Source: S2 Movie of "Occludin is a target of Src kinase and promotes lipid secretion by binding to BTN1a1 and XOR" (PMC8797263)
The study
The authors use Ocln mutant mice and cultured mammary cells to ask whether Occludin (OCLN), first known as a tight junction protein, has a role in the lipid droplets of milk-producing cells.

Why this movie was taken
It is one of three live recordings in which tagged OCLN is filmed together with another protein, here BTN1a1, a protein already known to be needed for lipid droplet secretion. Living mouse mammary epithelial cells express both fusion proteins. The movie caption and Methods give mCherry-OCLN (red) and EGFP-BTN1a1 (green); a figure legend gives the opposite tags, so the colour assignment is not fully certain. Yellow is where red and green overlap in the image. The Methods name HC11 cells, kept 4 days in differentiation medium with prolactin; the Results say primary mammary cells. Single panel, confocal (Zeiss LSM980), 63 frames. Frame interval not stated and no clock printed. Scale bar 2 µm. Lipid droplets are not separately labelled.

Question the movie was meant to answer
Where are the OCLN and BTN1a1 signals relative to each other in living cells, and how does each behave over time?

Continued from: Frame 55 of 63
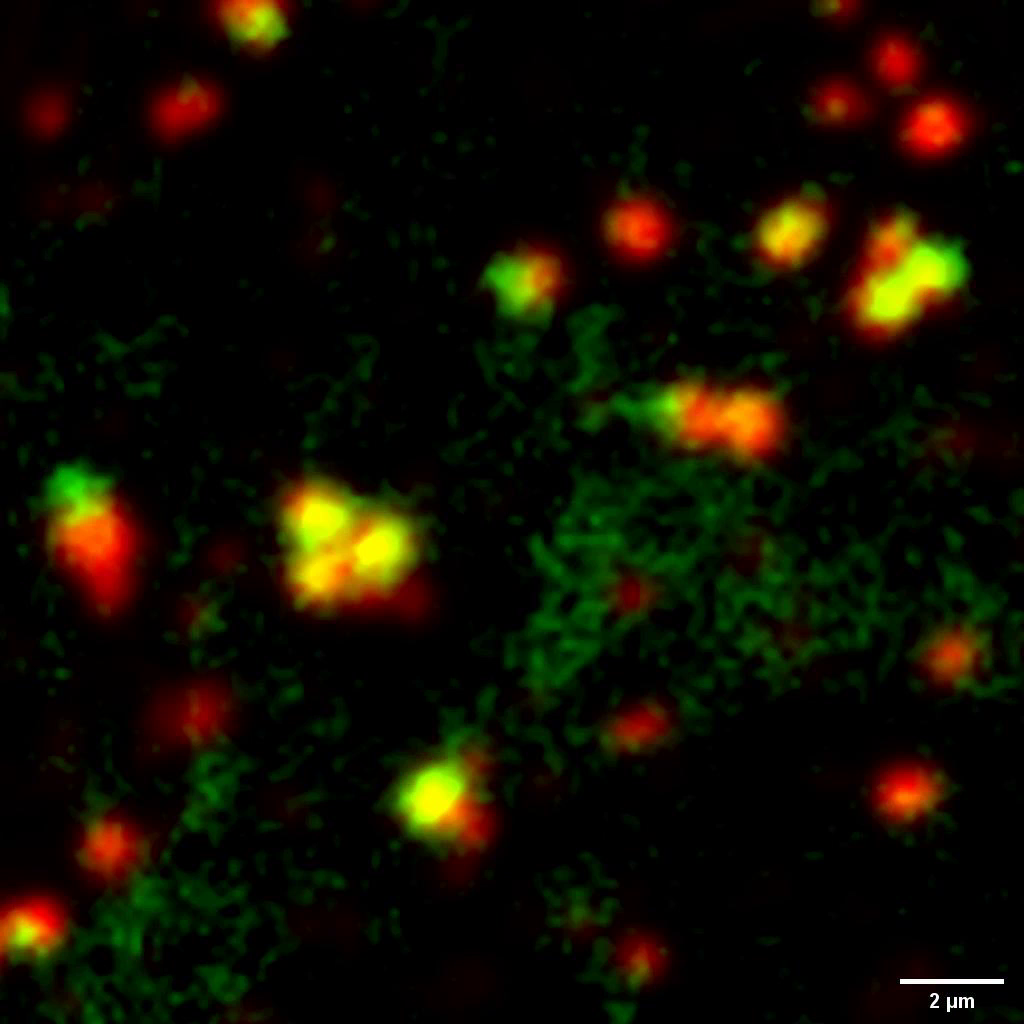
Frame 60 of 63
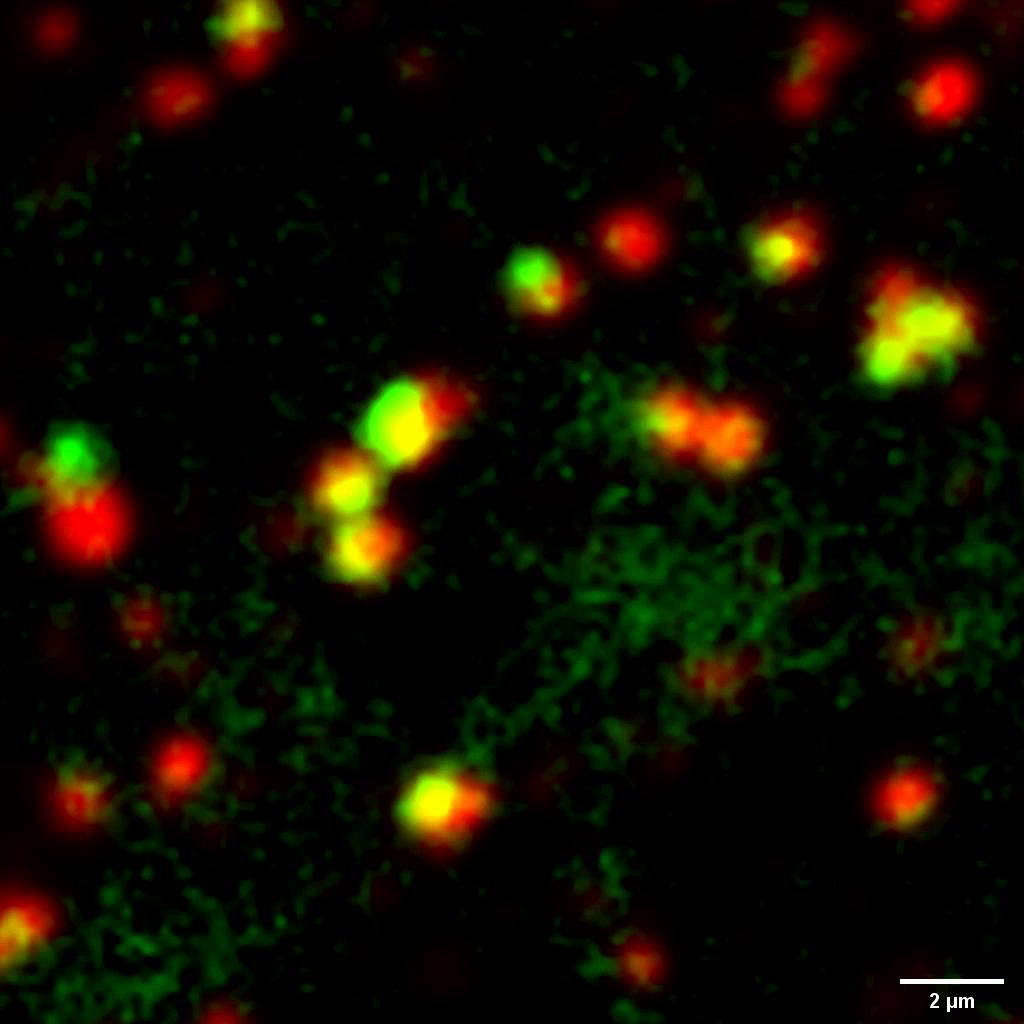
The main packet opens from a triangle into a chain without losing its three mixed bodies, so its links behave like flexible joints, with weak tethers or a shared track as possible causes. One member swings outward, its BTN1a1 appearing ahead before OCLN rejoins it in the next frame, again as co-transport with channel delay predicts. The chain then shifts about 0.7 µm together, and OCLN-rich material reappears on the leading member's far side, probably the dim lobe returning to focus. The presumed OCLN-rich tail brightens but stays apart, still without clear BTN1a1, supporting my reading that its fading was loss of focus.

In the elongated cluster, the signals come to overlap broadly, then split sharply; I was too confident that its BTN1a1-rich end showed different composition, since tumbling or delay could contribute. Yet a nearly stationary mixed body across the field keeps BTN1a1 on much the same flank, and the BTN1a1-rich body below the packet retains OCLN on one side, favouring docked neighbours or subdomains there.

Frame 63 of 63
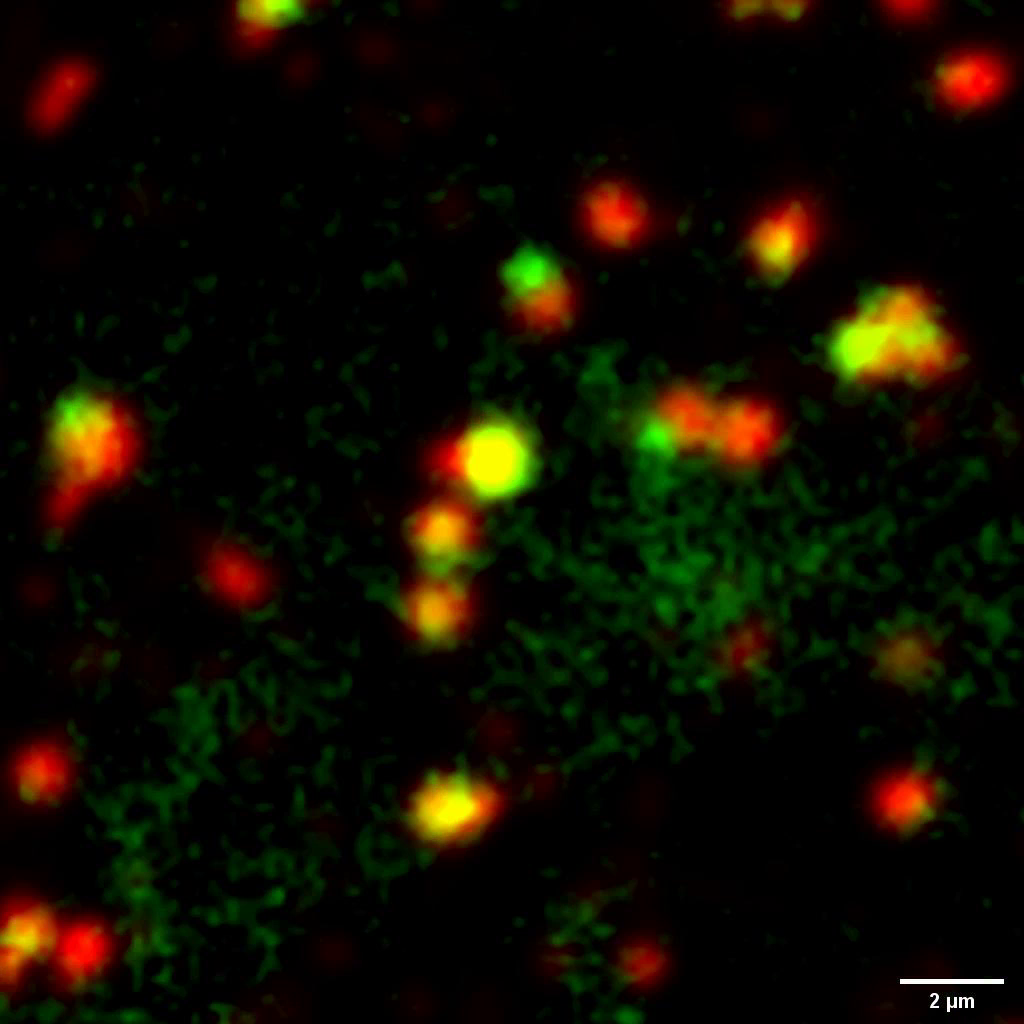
The main packet now travels as one unit, the clearest evidence yet that its members are physically linked or share one carrier. Its three mixed bodies move about 2 µm in the same direction without changing order or fusing. BTN1a1 points ahead during the move, then largely overlaps OCLN again, as co-transport with a channel delay predicts. OCLN-rich material ends on the opposite side of the leading body, so its lobe may have swung behind it. A separate OCLN-rich body heads toward the packet, but I cannot tell whether it is the former tail.

In the elongated cluster, OCLN moves to where BTN1a1 already was and they overlap, so its sharp split was mostly delay. The nearly stationary mixed body keeps BTN1a1 on one flank throughout, favouring docked neighbours or subdomains.

The movie therefore supports OCLN and BTN1a1 sharing mobile, incompletely matched structures; it does not identify them as lipid droplets or show secretion.

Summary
In milk-producing cells, lipid droplets grow at the ER and leave the apical surface wrapped in membrane, a step that needs BTN1a1. Here, prolactin-treated mammary cells carry tagged OCLN and BTN1a1 on compact bodies of about 1 µm. No clock is given, so times are frame numbers.

From frame 1 many bodies carry both proteins, while others carry mostly OCLN. The bodies continually touch, regroup and part without clear fusion. The main packet folds into a ring by frame 2. By frame 19 it holds a steadier set of mixed bodies, which flexes through frames 25-60 and moves together by about 2 µm near frame 63. An OCLN-rich tail repeatedly docks and leaves (frames 19-51) without clearly gaining BTN1a1. One OCLN-rich body makes a directed run of about 3.5 µm around frames 51-55, probably along a track. Another loses more than half of its BTN1a1 signal around frames 48-56 while keeping most of its OCLN. Weak tethers, shared tracks or crowding could hold the groups together. No droplet secretion is seen.

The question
The movie answers partly. About half of the OCLN bodies carry clear BTN1a1, far more than the few per cent expected from chance overlap, and on these the two usually travel together (frames 31, 38-46, 60-63). Overlap is incomplete: OCLN-rich bodies persist beside mixed ones (frames 19, 31, 46), and BTN1a1 also gives a faint mesh, perhaps ER or background. Across the whole movie BTN1a1 matches OCLN's next position better than its previous one, so a channel delay of a fraction of a frame explains many side-by-side patterns, helped by a constant shift of about 0.1 µm. Larger, lasting offsets on nearly stationary bodies (frames 48-63) suggest docked neighbours or subdomains. The movie shows neither direct binding nor that the bodies are lipid droplets. In the companion recording with the droplet coat protein PLIN2, compact OCLN bodies mostly lie outside or against the ring-shaped droplets, and other work in HC11 cells finds OCLN on endosomes (PMC11321699), so droplet identity should not be assumed here. Reversed tags would swap the protein names.

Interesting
1. The bodies cluster without visible fusion, and the main packet keeps its three mixed members from about frame 25 to 63. This could mean tethering that resists membrane mixing. I am fairly confident of the clustering, not of the cause. Fast 3D imaging, correlative electron microscopy and photoactivating one member would test for links and exchange.

2. Some bodies stay nearly in place, including an OCLN-rich one far from the packet that stays within about 0.7 µm throughout (frames 1-63), while others move several µm. This suggests local anchoring alongside transport. I am confident of the difference; the mechanism is a guess. Tracking with labelled microtubules and actin, then nocodazole or latrunculin, would test it.

3. The OCLN-rich tail gains no clear BTN1a1 despite repeated contact, and another OCLN-rich body loses much of its BTN1a1 signal while mixed neighbours keep theirs. OCLN-rich bodies may be a distinct compartment, or one that acidifies and quenches EGFP. I am confident of the signal loss, less of its cause or of the tail's identity between frames. Lysosome, endosome and droplet markers, swapped tags, a pH-resistant tag and simultaneous two-channel capture would separate these possibilities.

